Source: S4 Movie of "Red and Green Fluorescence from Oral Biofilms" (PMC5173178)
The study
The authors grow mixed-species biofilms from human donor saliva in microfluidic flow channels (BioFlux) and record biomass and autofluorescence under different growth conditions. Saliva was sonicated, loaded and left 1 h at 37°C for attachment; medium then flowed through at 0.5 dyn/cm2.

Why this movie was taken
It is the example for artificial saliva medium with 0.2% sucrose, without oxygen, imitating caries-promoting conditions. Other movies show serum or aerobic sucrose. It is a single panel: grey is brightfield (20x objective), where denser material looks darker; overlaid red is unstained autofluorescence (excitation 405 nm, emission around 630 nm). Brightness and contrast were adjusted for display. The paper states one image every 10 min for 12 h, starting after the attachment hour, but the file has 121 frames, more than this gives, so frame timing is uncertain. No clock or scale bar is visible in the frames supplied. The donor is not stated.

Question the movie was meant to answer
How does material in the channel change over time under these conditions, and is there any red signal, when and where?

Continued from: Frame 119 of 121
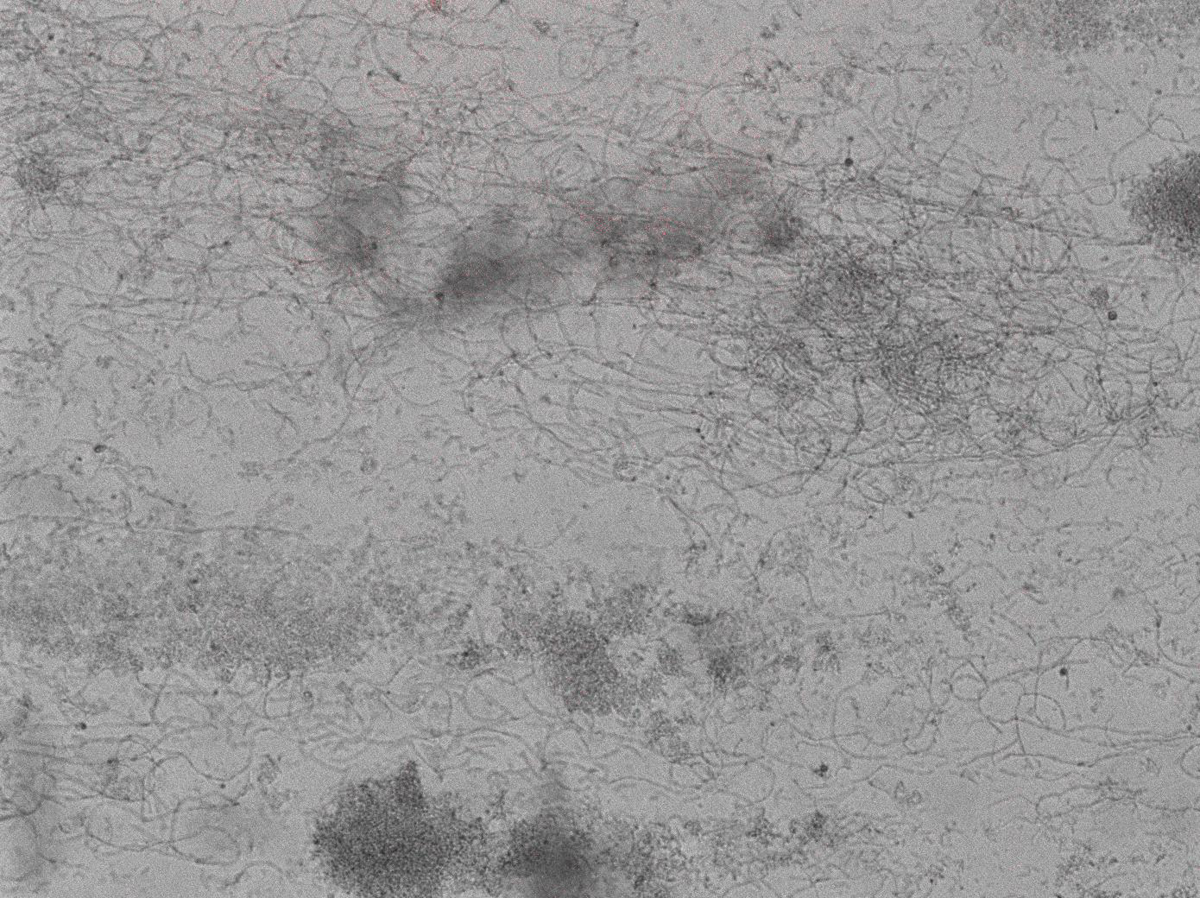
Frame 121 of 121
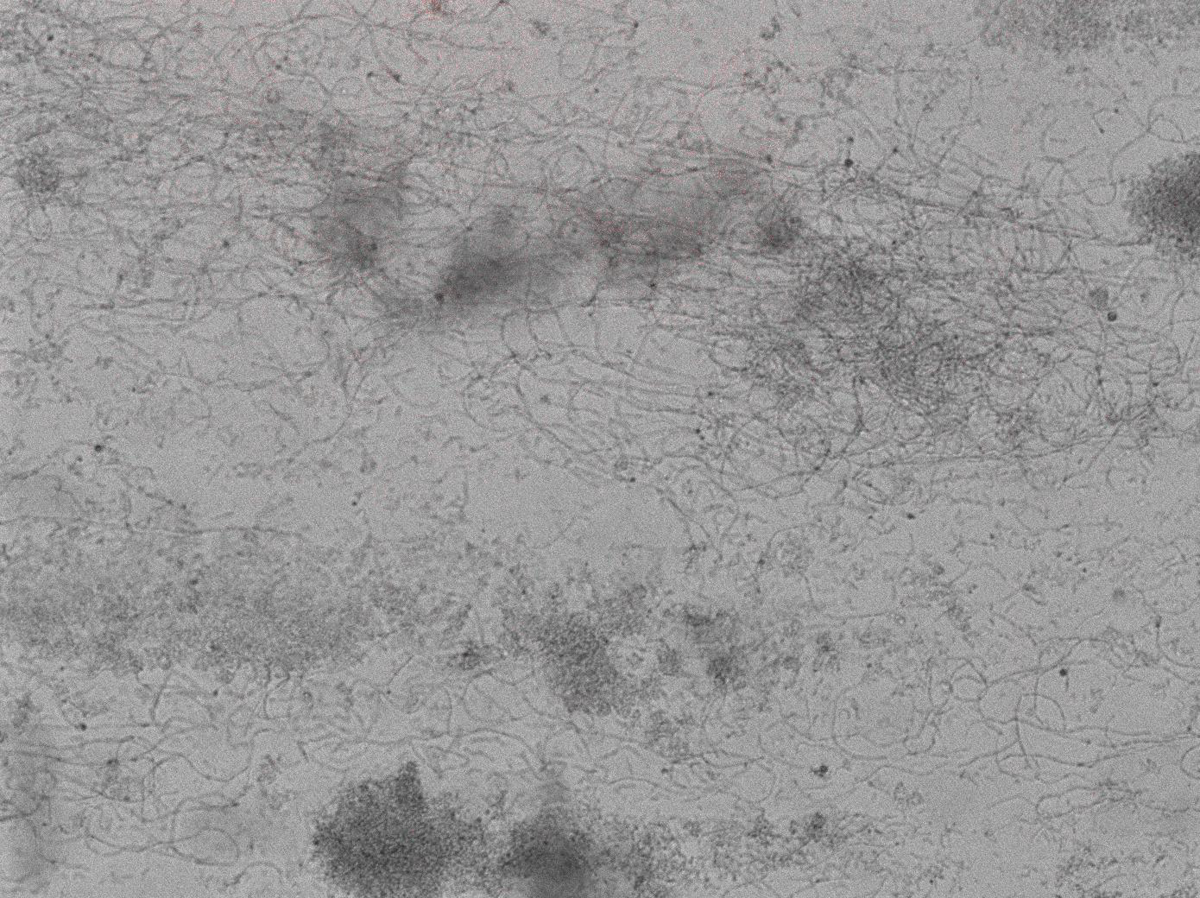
The community ends the movie still nearly arrested: the wall colonies keep their margins, the filaments keep their loops and crossings, and the arched band stays anchored. The band looks slightly paler at the end, but bare wall lightens too, so this is not evidence of biomass loss. A few specks again appear or vanish over open wall, while the one beside the upstream filaments stays put. No growth can be resolved over so short an interval; the slow darkening of the upstream lower colony seen before shows that activity had not stopped altogether. Poor nutrient supply and acid after flow failed remain the likeliest reasons, untested.

Red speckle over the band and upper mesh only flickers, the small patch at the upper margin persists, and the lower colonies still lack clear autofluorescence. Across this movie, then, biomass rose through early local growth and capture, and fell through abrupt detachment. Clear red signal came mainly with carried particles and the large transported mass; porphyrin remains a plausible but untested source.

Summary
Salivary bacteria attach to the channel wall, grow into colonies and filaments, catch passing material and lose it again to drag. Sucrose probably supports this through fermentation and sticky glucans, but neither is visible. At frame 1 the wall is nearly bare. To frame 41 the lower colony doubles in density about every three frames, apart from one stripping at frames 27–28, consistent with division, while filaments build a shifting mesh. At frames 41–42 colonies are stripped again. At 43 a huge mass arrives too fast for local growth, then creeps and stretches downstream (frames 44–45) while the wall colonies regrow. A larger load lodges by frame 46, spreads until 50 and is gone at 51, thinning the lower colony once more. One more band is captured by frame 52. From about frame 56 the community barely changes, and from frame 73 loose specks drift slowly backward, so forward flow has probably stopped. Only the upstream lower colony slowly darkens. Spread evenly over 12 h, the arrivals fall near 4–5 h and the arrest lasts about 6 h; at the stated 10 min per frame they would fall near 7–8 h and last over 10 h. A three-frame doubling is about 18 or 30 min respectively; the slower value is easier to reconcile with growth by division, though capture could contribute.

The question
The movie answers partly. Biomass change is clear: sparse cells (frame 1), growth and filament capture (to 41), stripping, arrival and sloughing of large masses (41–51), then near arrest (56–121). Red autofluorescence does occur. It comes first on a fragment passing at frame 12, then on granules at frames 34–35 and 39–41 and in the mass at 43–45, then as patches and foci in the larger mass (46–50). It left with that mass at frame 51. A red clump at the upper margin persists to the end, and a red speck drifts by around frames 73–82. The faint upper haze was already present over bare wall at frame 1, so it is mostly background. After frame 51 the middle and downstream lower colonies carry a trace of red, visible only when frames are averaged, with no steady rise. Gradual fluorophore build-up in wall colonies is therefore not shown, and neither the fluorophore nor an effect of sucrose or anoxia can be identified from this movie alone.

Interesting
1. Dense granular colonies, low in the field and at the downstream margin, outlast the passage of bulky biofilm, though each passage thins them and they regrow (frames 41–45, 46–52). They may adhere more strongly or be richer in glucan. Survival is clear, the cause a guess. Glucan staining, glucanase treatment and stepped shear would test it.

2. Filament movement and fast growth stop together near frame 56, and later a speck takes over twenty frames to drift upstream across the field. The serum and aerobic sucrose movies also become still at about frames 56–66, which points to a shared cause such as medium running out or pumping ending, rather than blockage of this channel alone. Confidence in arrest is high, in near-absent flow fairly high, in its cause low. Flow records, tracer beads, a pH probe and a medium change would separate these.

3. Red signal differs between bodies of similar darkness: the large mass is patchily red, the separate clump largely not (frame 46). The companion green-channel movie shows the same field, and there both bodies fluoresce, so the clump's weak red is not simply thinness. Species or maturity may set fluorophore content. Prevotella intermedia has a peak near 634 nm under 410 nm light (PMC4956196), and porphyrins from oral bacteria vary with growth medium (PMC10137314), so porphyrin fits but is unproven. Emission spectra with confocal FISH, or sorting red material for sequencing and porphyrin chemistry, would test it.

